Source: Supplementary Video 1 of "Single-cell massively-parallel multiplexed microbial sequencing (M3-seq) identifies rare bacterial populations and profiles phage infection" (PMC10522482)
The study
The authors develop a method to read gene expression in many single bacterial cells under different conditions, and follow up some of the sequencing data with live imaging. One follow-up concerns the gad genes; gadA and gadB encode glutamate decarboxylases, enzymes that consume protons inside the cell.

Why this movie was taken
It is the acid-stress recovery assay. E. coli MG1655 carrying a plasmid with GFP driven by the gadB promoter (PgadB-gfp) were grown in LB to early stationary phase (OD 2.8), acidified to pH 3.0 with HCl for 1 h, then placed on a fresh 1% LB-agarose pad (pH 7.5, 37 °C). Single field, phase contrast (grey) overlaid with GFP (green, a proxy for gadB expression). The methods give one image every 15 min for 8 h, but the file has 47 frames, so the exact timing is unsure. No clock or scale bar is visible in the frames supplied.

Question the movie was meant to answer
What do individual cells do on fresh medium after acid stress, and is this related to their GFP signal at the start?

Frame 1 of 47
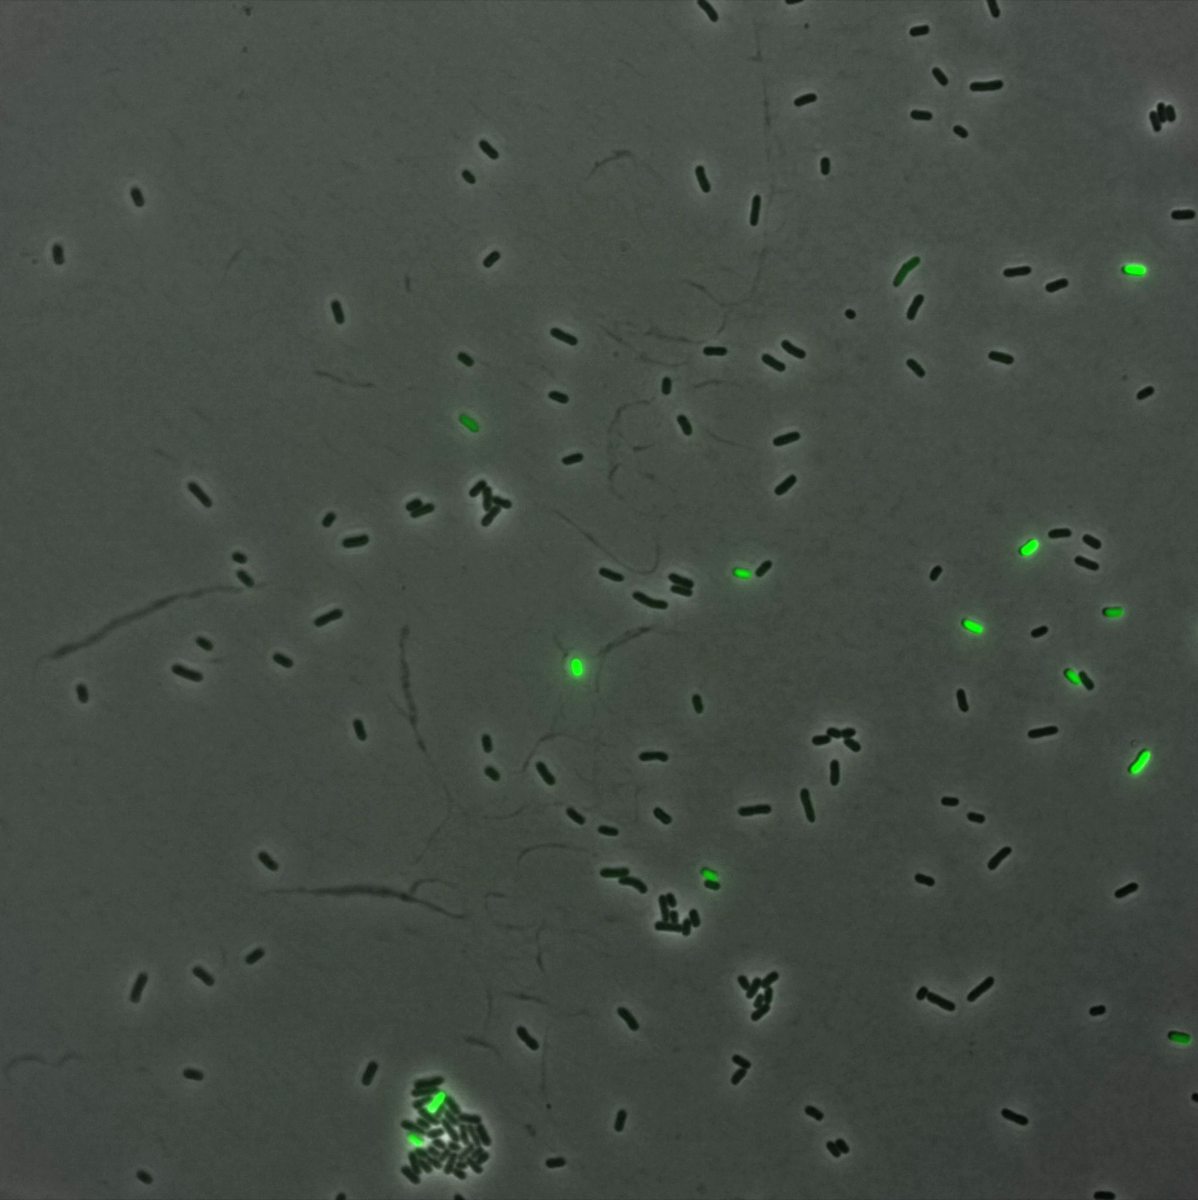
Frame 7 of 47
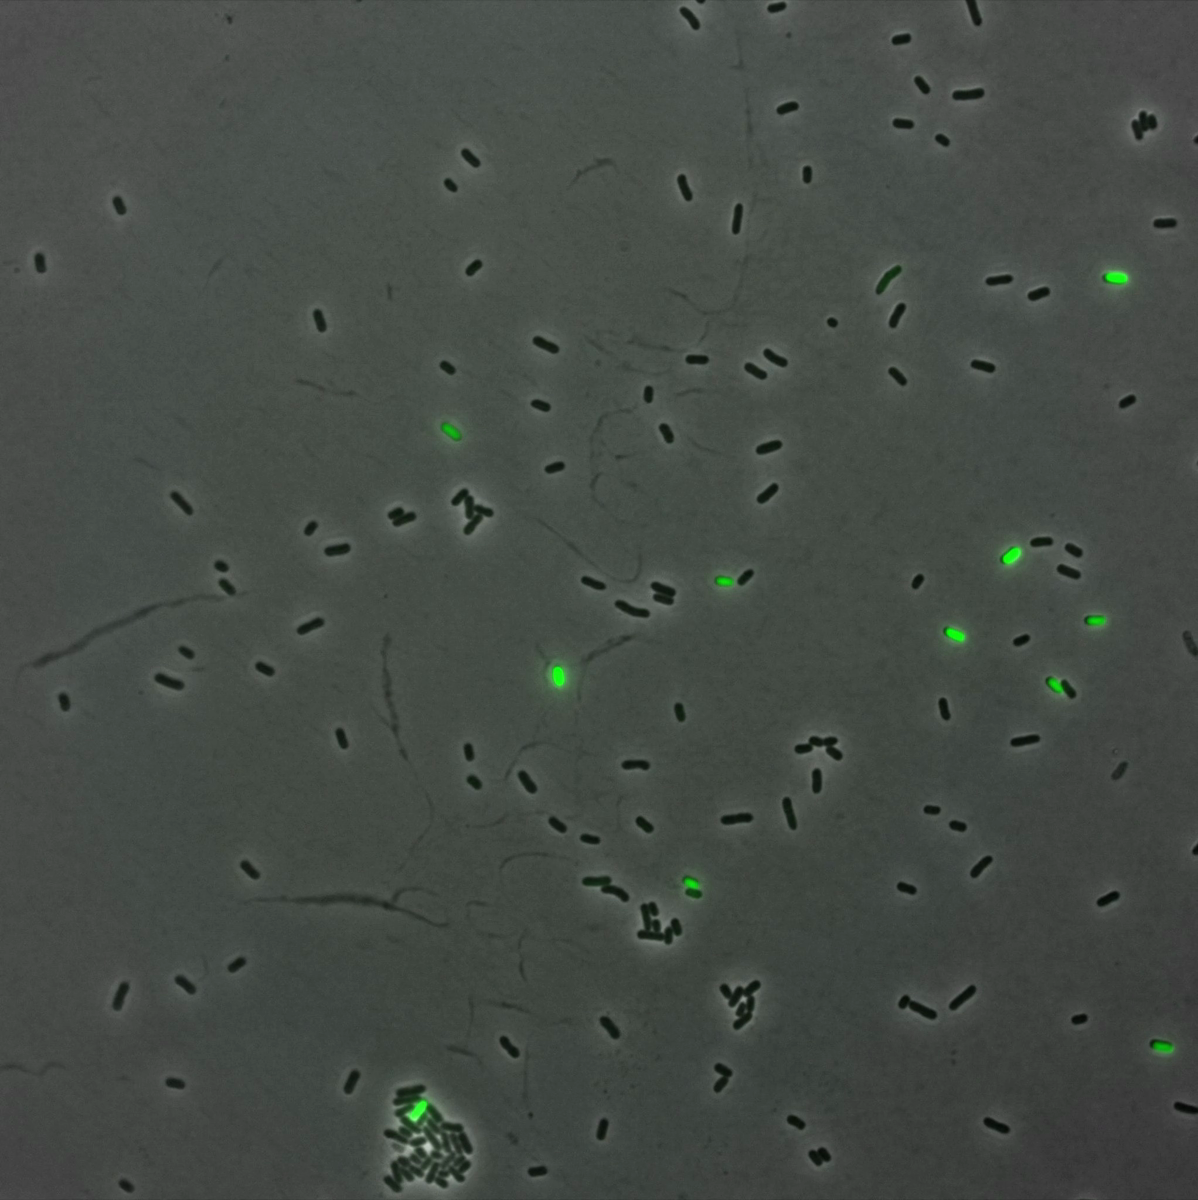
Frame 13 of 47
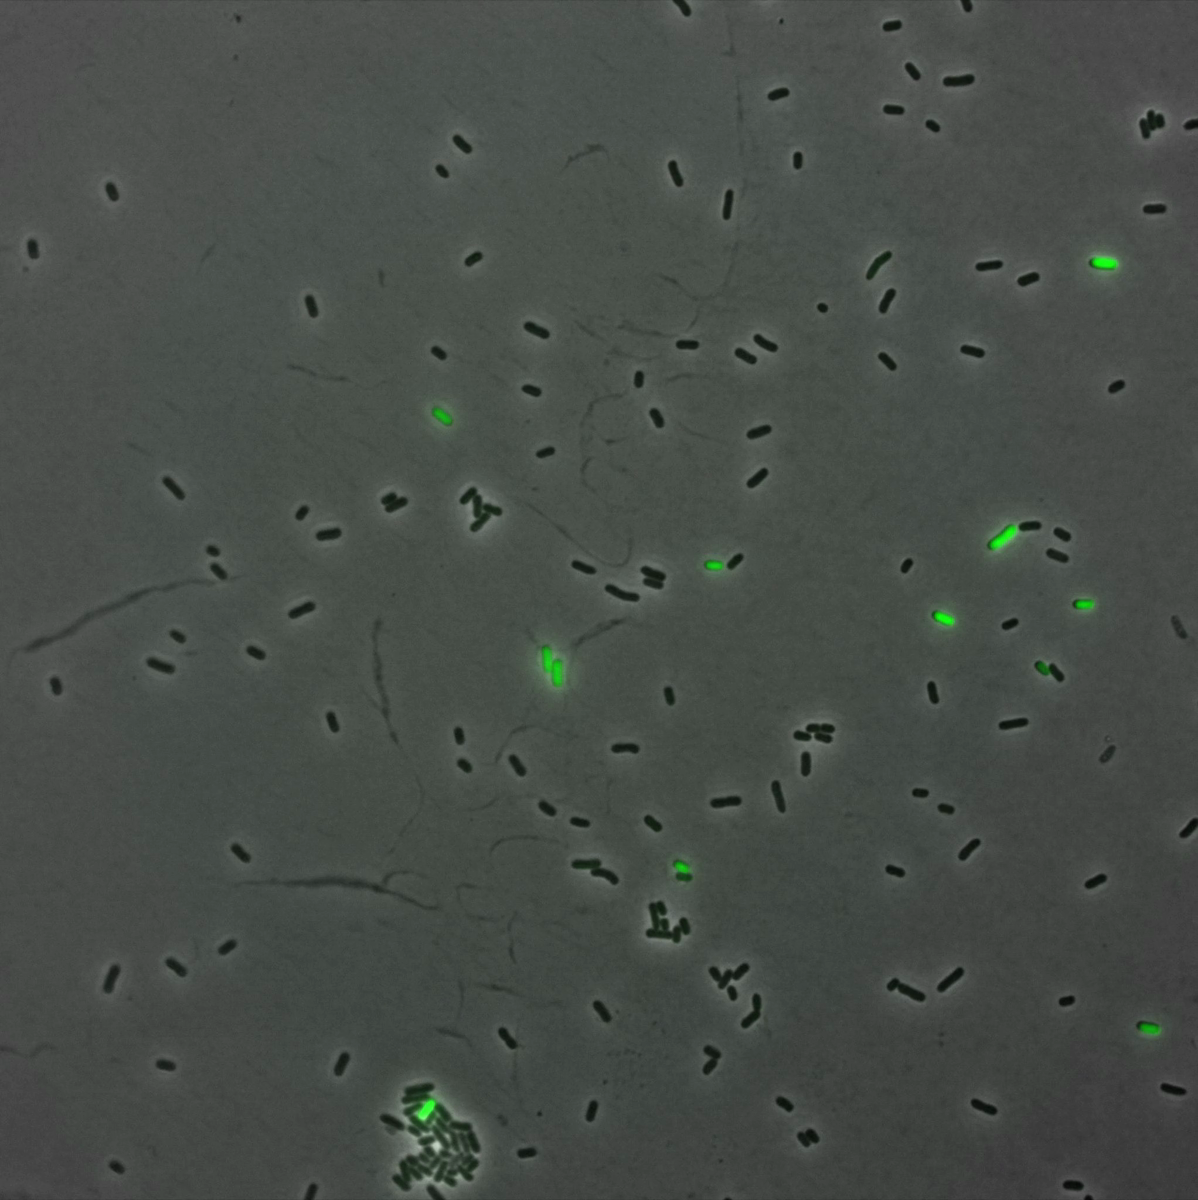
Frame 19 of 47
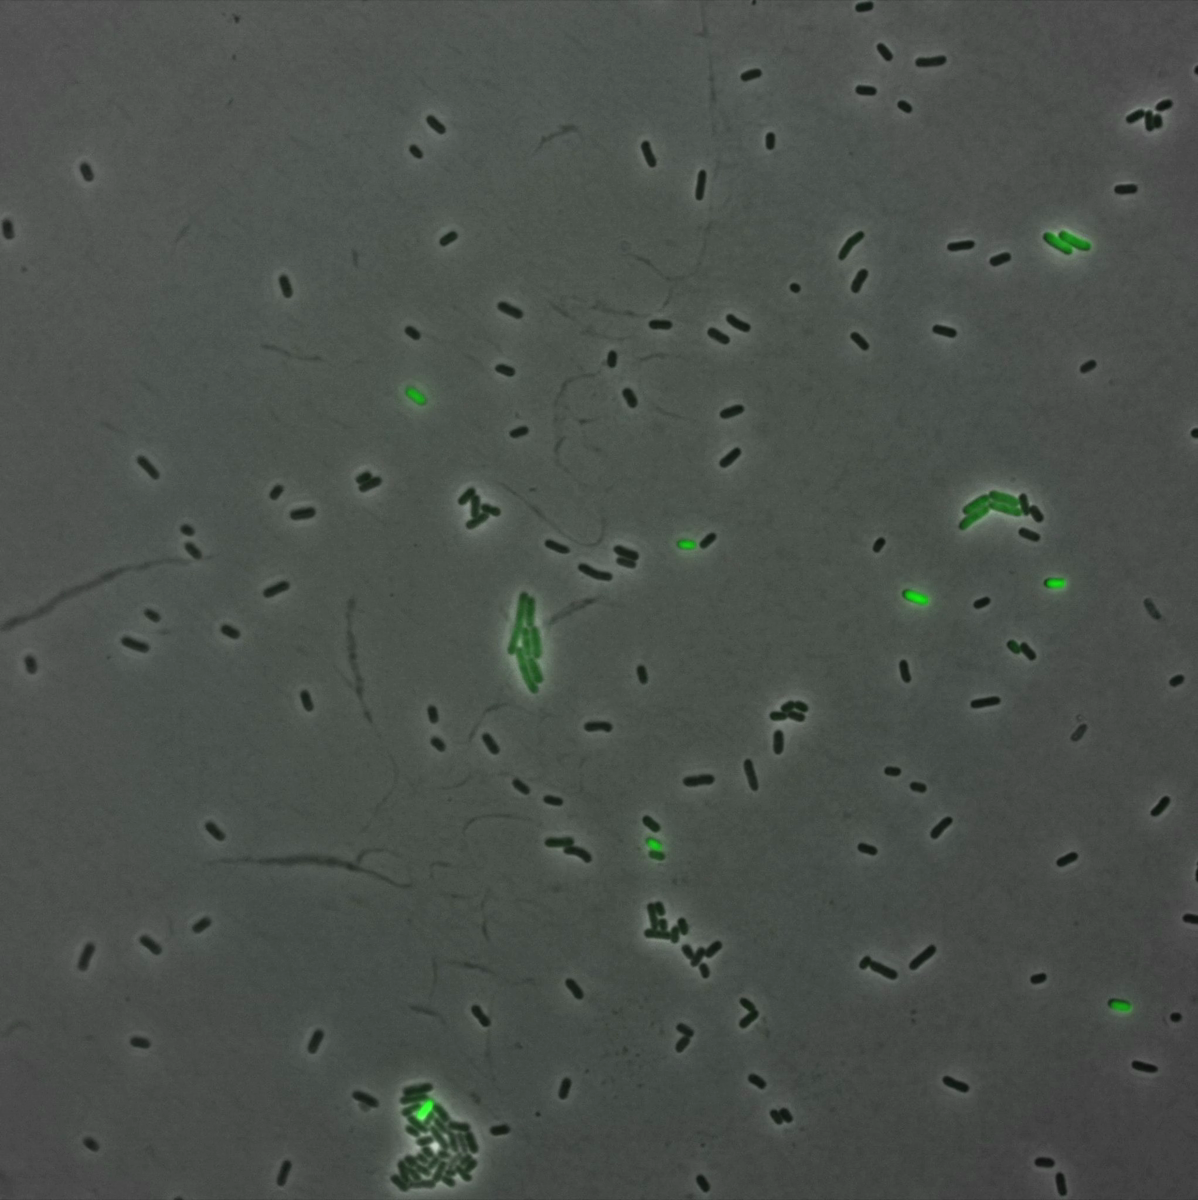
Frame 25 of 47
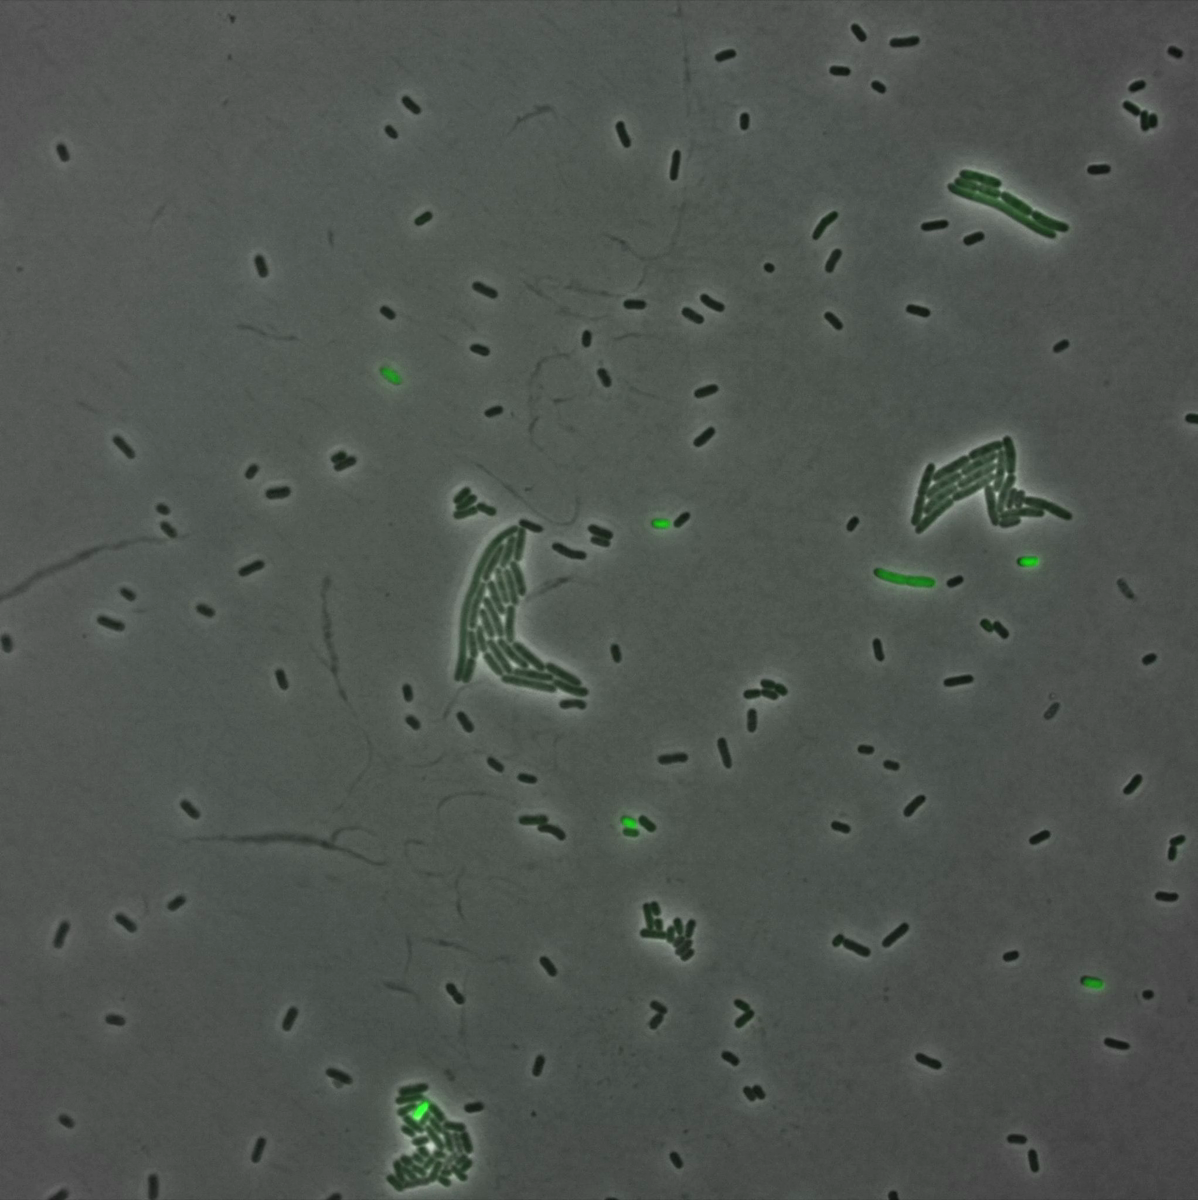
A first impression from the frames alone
Bright cells either restart or burst, while dark cells visibly do neither. Frames: four bright cells found lineages and three bright cells become pale ghosts by frames 2, 6 and 7. No tracked dark cell clearly grows or lyses, although dark cells are far more numerous. The simple reading is that Gad protects. That does not predict lysis confined to the high-signal class. Inference: high signal may mark cells that are still metabolically active. Activity would permit regrowth but would also expose a damaged envelope to turgor or autolysins on return to rich neutral medium, while dark cells are too inert to do either. Plasmid or GFP burden, or a few chance lyses, could also explain it.

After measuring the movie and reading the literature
Only green cells burst, but most do neither
In one field of acid-stressed bacteria put back on fresh medium, 4 of 15 glowing cells regrew, 3 suddenly burst, 2 slowly lost their glow and 6 just sat there still glowing, while none of 84 tracked dark cells grew or burst, perhaps because most were already dead.

The bacteria spent an hour at pH 3 and were then placed on fresh neutral medium. The proposed finding was that cells bright for the gadB reporter regrow or burst, while dark cells do neither. Its cause cannot be tested here: there is no viability dye, activity dye, empty-vector or pre-acid image of this field, and the authors' reporting summary gives N=1 for this imaging.

What is seen is clear. Of 15 green cells, three lose fluorescence and most phase contrast between frames and stay as pale ghosts, and four regrow. Eight do neither: two fade slowly with bodies intact and six remain green and ungrown, one until the last frame and four until colonies overrun them. So the either-or is wrong. Of 84 dark cells followed for 18 frames, none grew appreciably or ghosted, in a measurement that detects cell 75's lysis.

The lysis contrast is fragile. Three in 15 against none in 84 gives p=0.003, without the edge cell p=0.019, and with isolated cells only, one in 12, p=0.125; classes were drawn after the fact. Brightness predicts regrowth (four of the five brightest isolated cells against none of seven) but not bursting (one against none, p=0.42), and clump cell 116 burst with less signal than the top five.

I favour, modestly, a plain explanation: GFP is retained by cells whose fate the acid had not settled, so later lysis falls among them, while most dark cells were dead or never expressed the reporter. In the acid movie some green cells lose GFP while the body remains, and the authors suggest denaturation. Five dimmer green cells brighten 13-69% in five frames, the regrowers 3-6%, as if acid-quenched GFP recovers; saturation or maturation could also explain this, and arrested cell 54 does not brighten. Frame 1 contains no ghosts, which fits static acid death but equally fits lysis that belongs to recovery, so the first reader's idea stays open.

The paper reports that dividers had high GFP and scores only division. Fig. 2i is this field, arrows on the four dividers; the first cell to burst is present at 0 and gone by 120 min, uncommented. Fig. 2j's low tail means dim cells elsewhere may divide. Regrowing, arrested and lysed classes with reporter GFP are known after ampicillin (PMC5738893). What remains new is a small acid example, and a caution that high gadB-GFP at transfer is not sufficient for recovery.

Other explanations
1. First reader's idea: high signal marks active cells whose activity drives lysis on rich medium. About 20%. For: all 3 bursts come in the first hour on fresh medium, and no ghosts are present at frame 1. Against: 6 of 15 green cells stay green, neither growing nor bursting; bursting does not follow brightness (1/5 v 0/7); cell 75 burst within the first interval. Activity untested.
2. Chance: three events, one in a clump, one at the edge; p=0.125 for isolated cells. About 15%.
3. Plasmid, GFP or gad burden. About 6%. The paper shows gad overexpression slows growth (Fig. 2k-m); no lysis data, no promoterless control.
4. Light damage selective for GFP. About 4%. Founders equally bright survive the same light, but not excluded.
Imaging artefact: rejected; neighbours are unchanged in the same frames and ghosts persist.

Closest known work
Nearest: PMC5738893 (opened, passages): single E. coli after ampicillin sorted with reporter GFP into regrowing, intact non-growing, dead unlysed and lysed, with lysis during or after treatment. Same fate classes; left as new is only the acid case with gadB signal, 3 bursts of 15 green cells in one field.
PMC10522482 (opened): source, same field; high GFP linked to regrowth.
PMC7346475 (opened, passages): after ampicillin few fluorescent-protein-retaining cells regrow; signal loss marks lost integrity. Differs in stress and method.
PMC13707565 (opened, passages): GadA/GadB-low cells give more persisters to antibiotic under acid; the gadAB mutant is dormant-like. Warns that dark cells could be dormant, not dead; no recovery lysis in passages read.
PMC2851621, PMC5686162 (abstracts only): cytoplasmic pH imaging or GFP fluorimetry in acid-stressed E. coli; relevant to quenching.

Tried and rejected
A brightness threshold for bursting: dropped, cell 116 and the test (p=0.42) go against it. Drift or edge exit as cause of disappearance: rejected. Fixed-window 'fade' flags in dark objects 8, 42, 84: objects moved from the window. Late depth drops at frames 29-32: not used. Dark cells gaining GFP on neutral medium: not seen. A check stopped on an edge object; summary tests rerun in a check. Searches for lysis on return from acid gave no direct match, which is not proof of absence.

